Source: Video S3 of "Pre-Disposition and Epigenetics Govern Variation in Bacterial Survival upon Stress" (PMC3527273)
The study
The authors grow clonal Escherichia coli (MG1655 derivative) from single cells into micro-colonies in a microfluidic device, switch the medium to a low, sub-inhibitory dose of the antibiotic streptomycin, and follow the growth and heat-shock reporter signal of individual cells within their lineage.

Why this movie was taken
It is one of two example movies of a micro-colony grown first without streptomycin and then with it, added at about the fourth generation. Cells carry YFP driven by the ibpAB promoter, a reporter of the RpoH heat-shock response; green is presumably this YFP signal (brighter means more reporter). The thin magenta marks on the cells are not explained; they may be segmentation outlines. Single panel. Cells lie under a thin agarose pad fed with LB, then LB plus 3 µg/ml streptomycin, at 37°C. The printed label gives minutes and "Strep -" (without) or "Strep +" (with), from 5 to 224 min; fluorescence was imaged every 3 min. No scale bar.

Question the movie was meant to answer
How do growth and reporter signal of individual cells and their descendants compare without and with streptomycin?

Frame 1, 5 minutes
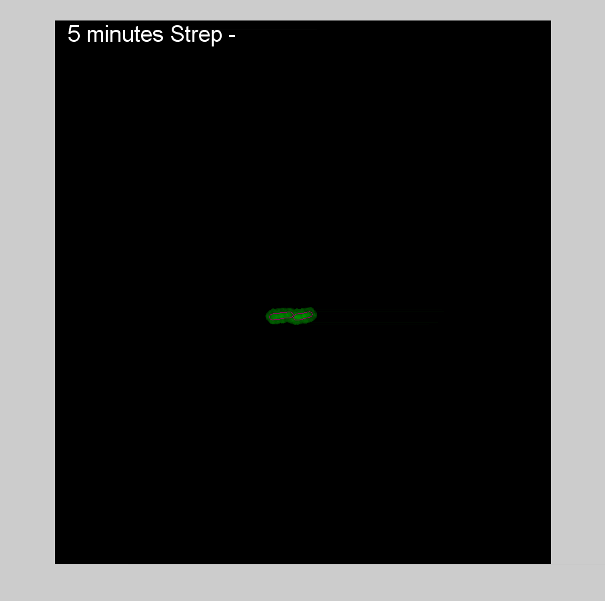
The micro-colony begins as two E. coli rods joined end to end, almost certainly sisters from one recent or nearly finished division, since each has its own outline and the outlines meet at a slight bend between them. Each rod lengthens and divides at its middle, so in LB at 37°C the pair should found a clone whose members share a genome but inherit their proteins, damage and old or new poles unequally.

The reporter reads out protein quality. RpoH (sigma-32) is normally held inactive and targeted for degradation with the help of chaperones such as DnaK; when misfolded proteins occupy those chaperones, RpoH is freed and transcribes heat-shock genes [PMC8406189], including ibpAB, whose small chaperones bind aggregates. Streptomycin binds the 30S ribosomal subunit and causes misreading, so a low dose should load cells with faulty proteins without necessarily stopping growth. The experiment asks whether relatives cope alike or diverge.

For now there is no drug, and both sisters show low, similar ibpAB-YFP. YFP is stable and diluted mainly by growth, so this level reflects the mother cell's history before the movie as well as present RpoH activity, and it is not yet a clean drug-free baseline. Neither sister is visibly filamentous or swollen.

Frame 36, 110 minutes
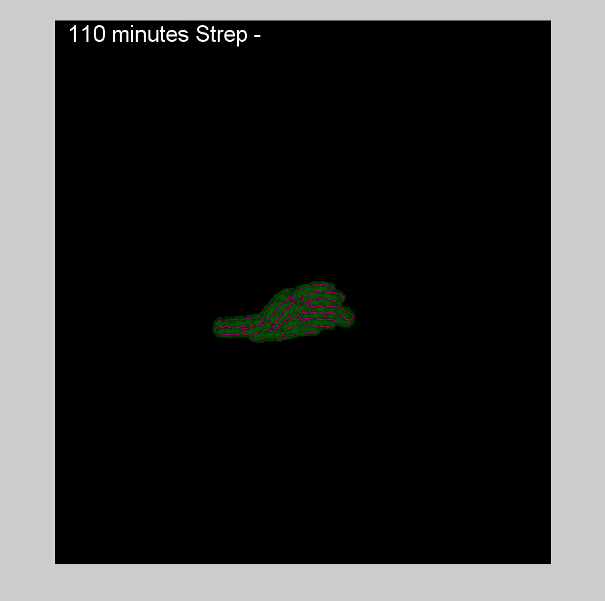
The clone leaves a slow start and enters exponential growth. The two sisters slide partly alongside each other by 23 minutes and have become four cells, each about founder-sized, by 41. Their combined length has then roughly doubled in 36 minutes. Growth speeds up, giving about eight cells at 74 minutes and about seventeen at 110, when colony area doubles roughly every 22 minutes. The latest cells are longer than the founders, as expected when E. coli adapts to rich medium, building ribosomes and dividing at a larger size; the slow start probably reflects recovery from pre-culture or loading. Elongating rods push on one another under the agarose, so they align, bend and fan out.

ibpAB-YFP dims by about a third across the clone, apart from brief brightness steps shared by all cells, which are an imaging effect. The clone has grown about sevenfold, so stable YFP carried over from the founders would have faded far more if synthesis had stopped. Basal RpoH activity therefore probably replaces most, but not all, of what growth dilutes. The dim level now is the drug-free baseline, and it is nearly the same in every cell, so no lineage stands out.

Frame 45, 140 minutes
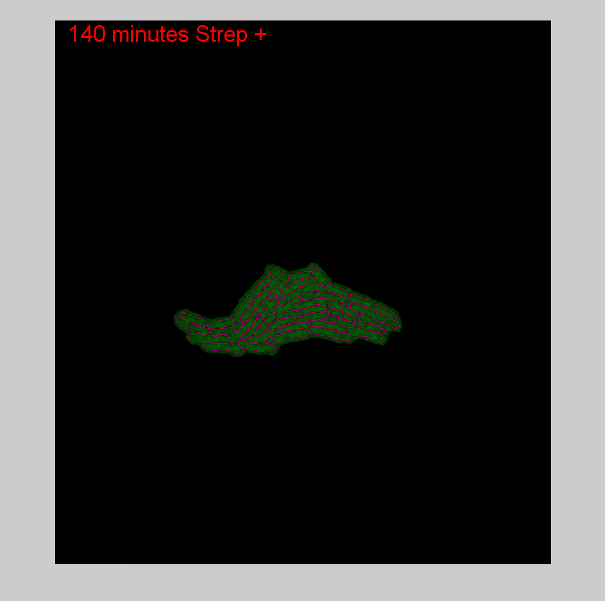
The clone meets streptomycin while growing fast, and neither its growth nor its stress reporter has visibly responded yet. The drug arrives between 125 and 131 minutes, at roughly the fourth to fifth generation. Colony area slightly more than doubles over the half hour, from about sixteen cells to well over thirty, and expansion continues through the switch with no obvious pause or filamentation. Elongating rods keep pushing their neighbours outward and tilt a few edge cells out of the aligned rows.

ibpAB-YFP stays low and similar across the clone. The earlier dimming has largely levelled off, so basal synthesis now probably keeps pace with dilution by growth.

About ten minutes of exposure is likely too short for a visible response. Streptomycin must diffuse through the agarose and enter each cell, a slow step at first, and misread proteins must then accumulate among a mostly sound proteome, occupy chaperones and free RpoH before new YFP can mature. The present uniformity therefore does not show that the cells tolerate the drug equally.

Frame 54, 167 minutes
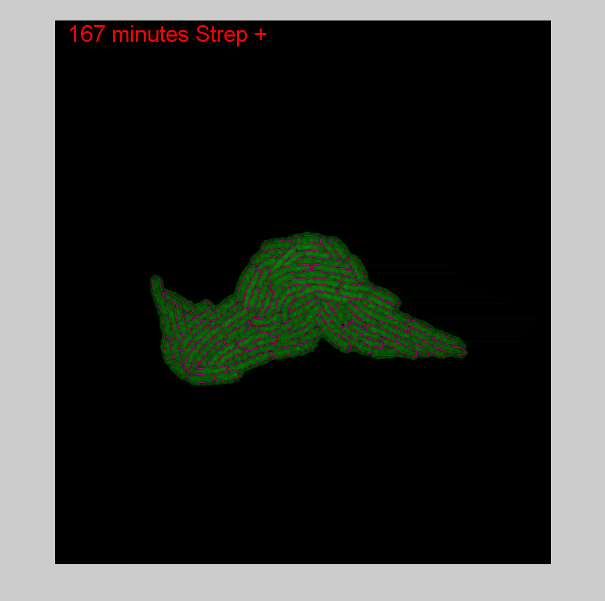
The clone now mounts a heat-shock response while still growing fast. ibpAB-YFP first exceeds its drug-free range at about 155 minutes, some 25 to 30 minutes after streptomycin arrived, and is clearly higher by 164 to 167. Colony area slightly more than doubles between 140 and 167 minutes, as fast as before the drug, so stable YFP would have halved without new synthesis. A rising level therefore means that promoter output has climbed well above its basal rate. Misread proteins are probably now occupying DnaK and other chaperones, which frees RpoH; the delay fits drug entry, damage build-up and YFP maturation.

The rise is broad but uneven, and cells begin to differ as soon as it starts. Many cells in the central dome and left lobe are brighter than those in the right arm and at the tips, and a tilted rod just beneath the dome's apex is already among the brightest. Unequal damage or drug uptake could cause this, but stray light from packed neighbours also favours interior cells.

No cell is obviously filamentous or arrested. Continued elongation buckles the aligned rows, folding the colony at a central hinge and swinging the left-end cells around.

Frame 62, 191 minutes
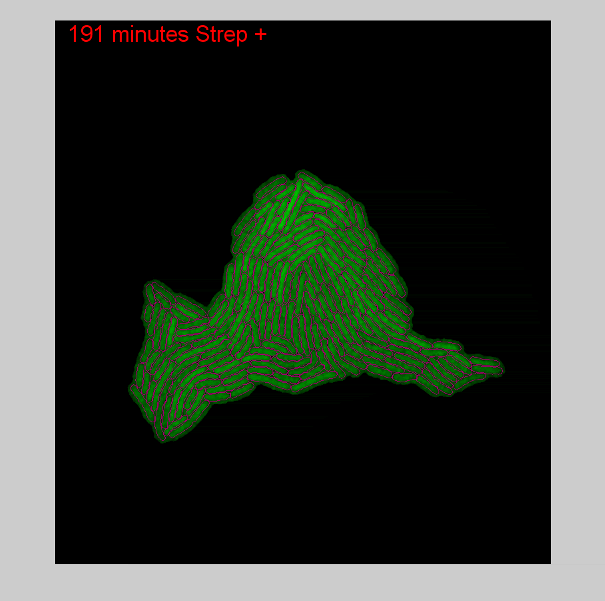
The heat-shock response strengthens about an hour into treatment, and cells separate further into stronger and weaker responders. ibpAB-YFP rises across the clone while colony area nearly doubles in 24 minutes, so synthesis still outpaces dilution; the doubling time, close to 24 minutes, is only slightly longer than the roughly 22 minutes seen around the switch. Misread proteins are probably keeping chaperones occupied and RpoH active.

A bright group stands out near the dome's apex, around the tilted rod that was already bright at 167 minutes, and a smaller patch brightens in the left lobe; much of the right arm stays dimmer. The apex group lies near the edge yet outshines deeper cells, which weakens my earlier stray-light explanation. Because siblings usually stay neighbours, these patches may be families sharing inherited YFP, damage or drug uptake, though only lineage tracing can show that.

One bright apex rod looks unusually long, perhaps a delayed division or two cells end to end; bright cells as a group are no longer than dim ones. Crowded growth turns central rows upright, fills the hinge notch and drives the dome outward.

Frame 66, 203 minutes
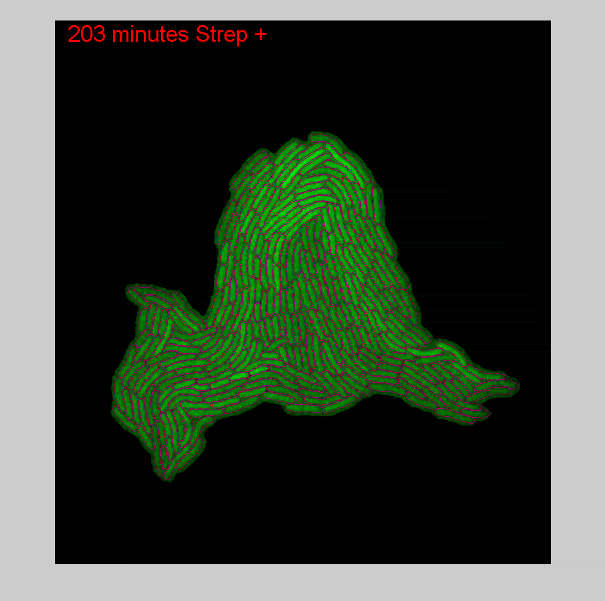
The clone keeps growing at nearly its earlier pace more than 70 minutes into streptomycin, while its cells diverge further in heat-shock output. Colony area expands by roughly a third or more in 12 minutes, so even a steady ibpAB-YFP level requires continued synthesis, and the brightening apex cells must be making reporter well above the rate of dilution. Misread proteins are probably still holding chaperones and keeping RpoH active.

The apex responders now form a broad band, bordered abruptly by a dimmer wedge of cells deep in the dome. That border argues further against stray light or a smooth drug gradient, and fits families inheriting different YFP, damage or uptake, though unrelated cells pushed together could look similar. Smaller bright groups also stand out near the hinge and where the right arm joins the dome, beside dimmer neighbours.

The bright cells show no obvious arrest. Some apex and shoulder rods look long, possibly from delayed division, but widespread filamentation is absent. Growth pushes the dome outward and bends rods at its flanks.

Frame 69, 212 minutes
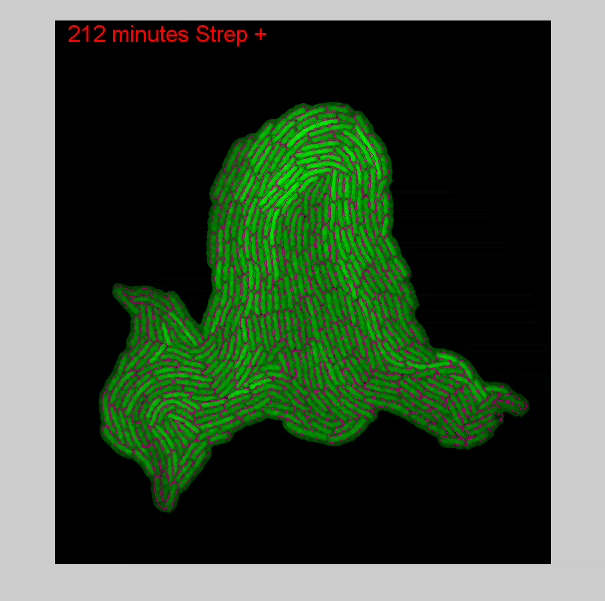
The clone continues to grow while the difference in heat-shock output between cells widens, more than 80 minutes into streptomycin. Colony area rises by roughly a quarter in nine minutes, a little slower than earlier, yet ibpAB-YFP still brightens around the apex. Those cells must be synthesising reporter faster than growth dilutes it, probably because misread proteins keep occupying chaperones and RpoH stays active.

The strong responders now form an arch over the dimmer wedge and down both its sides. As growth pushes the apex outward, the wedge moves with it and keeps its sharp border. The difference therefore travels with the cells, which favours inherited or cell-intrinsic causes over uneven illumination or a fixed drug gradient, though kinship remains untraced.

Neither bright nor dim groups arrest, but a modest cost may be appearing: the brightest regions expand about a tenth more slowly than the dimmer half of the colony. Damaged proteins could be slowing these cells, slower growth could itself concentrate their YFP, or crowding at the apex could do both. Some bright shoulder rods remain long. Edge rods turn along the apex margin as neighbours fill its notches, and the underside bulges outward.

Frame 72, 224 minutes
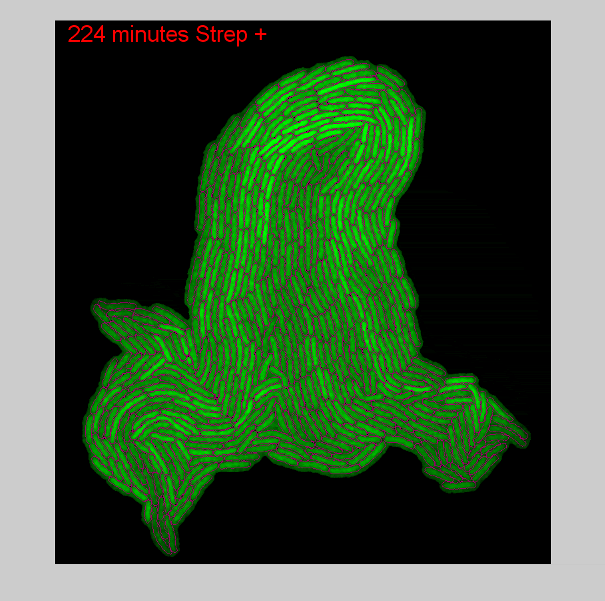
The clone keeps growing more than 90 minutes into streptomycin, and strong and weak heat-shock responders proliferate side by side, though not equally fast. Colony area rises by about a third in 12 minutes. That is a doubling time of about 27 minutes, compared with about 22 around the switch, so growth has slowed by a fifth or so; accumulating damage or crowding could be responsible. The arch still brightens, so its cells make ibpAB-YFP faster than growth dilutes it, probably because chaperones remain occupied by misread proteins and RpoH stays active.

The bright arch now continues as columns down both sides of the dome, while the wedge beneath it and the outer-left edge stay dimmer. Elongating wedge cells splay and tilt under the arch as the apex bends toward the right arm, yet the sharp border persists, supporting cell-intrinsic or inherited differences.

The brightest regions expand roughly a fifth more slowly than the dimmer half of the colony, at least up to 218 minutes. Slower growth both fits a cost of damage and helps to concentrate stable YFP. The bright cells are not filamentous: their lengths overlap those of the rest, so they are still dividing. Whether the groups are families, and how fast each cell grows, need single-cell lineage measurements.

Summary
A clone of *E. coli* grows from two joined rods at 5 minutes to roughly 500 cells at 224 minutes. Early ibpAB-YFP fades by about a third as growth dilutes reporter inherited by the founders, leaving a low, nearly uniform level by 110 minutes. Streptomycin arrives between 125 and 131 minutes. It is known to cause ribosomal misreading, and sublethal doses raise *ibpA* expression in other work [PMC6112618]; the faulty proteins probably occupy chaperones such as DnaK, freeing RpoH to transcribe heat-shock genes [PMC8406189].

The clone shows no visible response at 140 minutes. Reporter rises from about 155 minutes and is clear by 167, while colony area still doubles about every 22 minutes. Because growth dilutes stable YFP, this rise requires much more synthesis than before. Cells diverge as soon as the rise begins: a rod near the apex is already among the brightest at 167, its surroundings form a band by 203 and an arch with side columns by 224, around a persistently dimmer wedge. Growth slows gradually, to a doubling time of about 27 minutes at the end.

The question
The movie answers this partly. Without drug, cells grow quickly after a slow start and carry low, similar reporter (110 minutes; still so at 140, just after the switch). With drug, reporter rises in most cells, roughly doubling on average by 224, and cell-to-cell spread widens from about 4–5% to about 17% (167, 191, 203, 212 and 224). Growth continues without widespread arrest or filamentation, but late on it is about a fifth slower, and from about 200 minutes the brightest regions expand some 10 to 20% more slowly than the dimmer half.

Neighbouring cells increasingly share a level, which suggests that descendants resemble their relatives, but kinship is not marked and these growth rates are regional, not single-cell. The clone also ages and crowds as treatment proceeds. Attributing the divergence and the slowing to streptomycin therefore needs an untreated colony of the same size, plus lineage-resolved measurements.

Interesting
The bright arch and dim wedge keep a sharp border from 203 to 224 minutes while moving outward. Stress level may be inherited for several generations through YFP, aggregates or drug uptake. Sublethal streptomycin does produce aggregates that *E. coli* passes on asymmetrically [PMC6112618]. In the paper's companion colony kept in streptomycin throughout, the brightest cells lie at an edge, which also argues against stray light. I am moderately sure of cell-intrinsic differences, less of kinship. Lineage tracing comparing relatives with equally close non-relatives, using promoter activity rather than accumulated YFP, would test it.

The brightest regions begin to expand more slowly only after they have become bright. Damage may be costing them growth, or slow growth may be concentrating YFP, and apex crowding could contribute. Some bright rods look long at 191 to 212 minutes, but bright cells as a group are no longer than dim ones, so delayed division is unlikely to be general. Confidence is moderate for the slower expansion, low for its cause. Elongation rate tracked cell by cell against promoter activity would test it.

Several narrow tips stay dim at 224 minutes. Those cells may experience less damage or carry different poles; reduced stray light could also contribute. Confidence is low. Pole-age tracking, a constitutive control fluorophore and labelled aminoglycoside would separate these explanations.

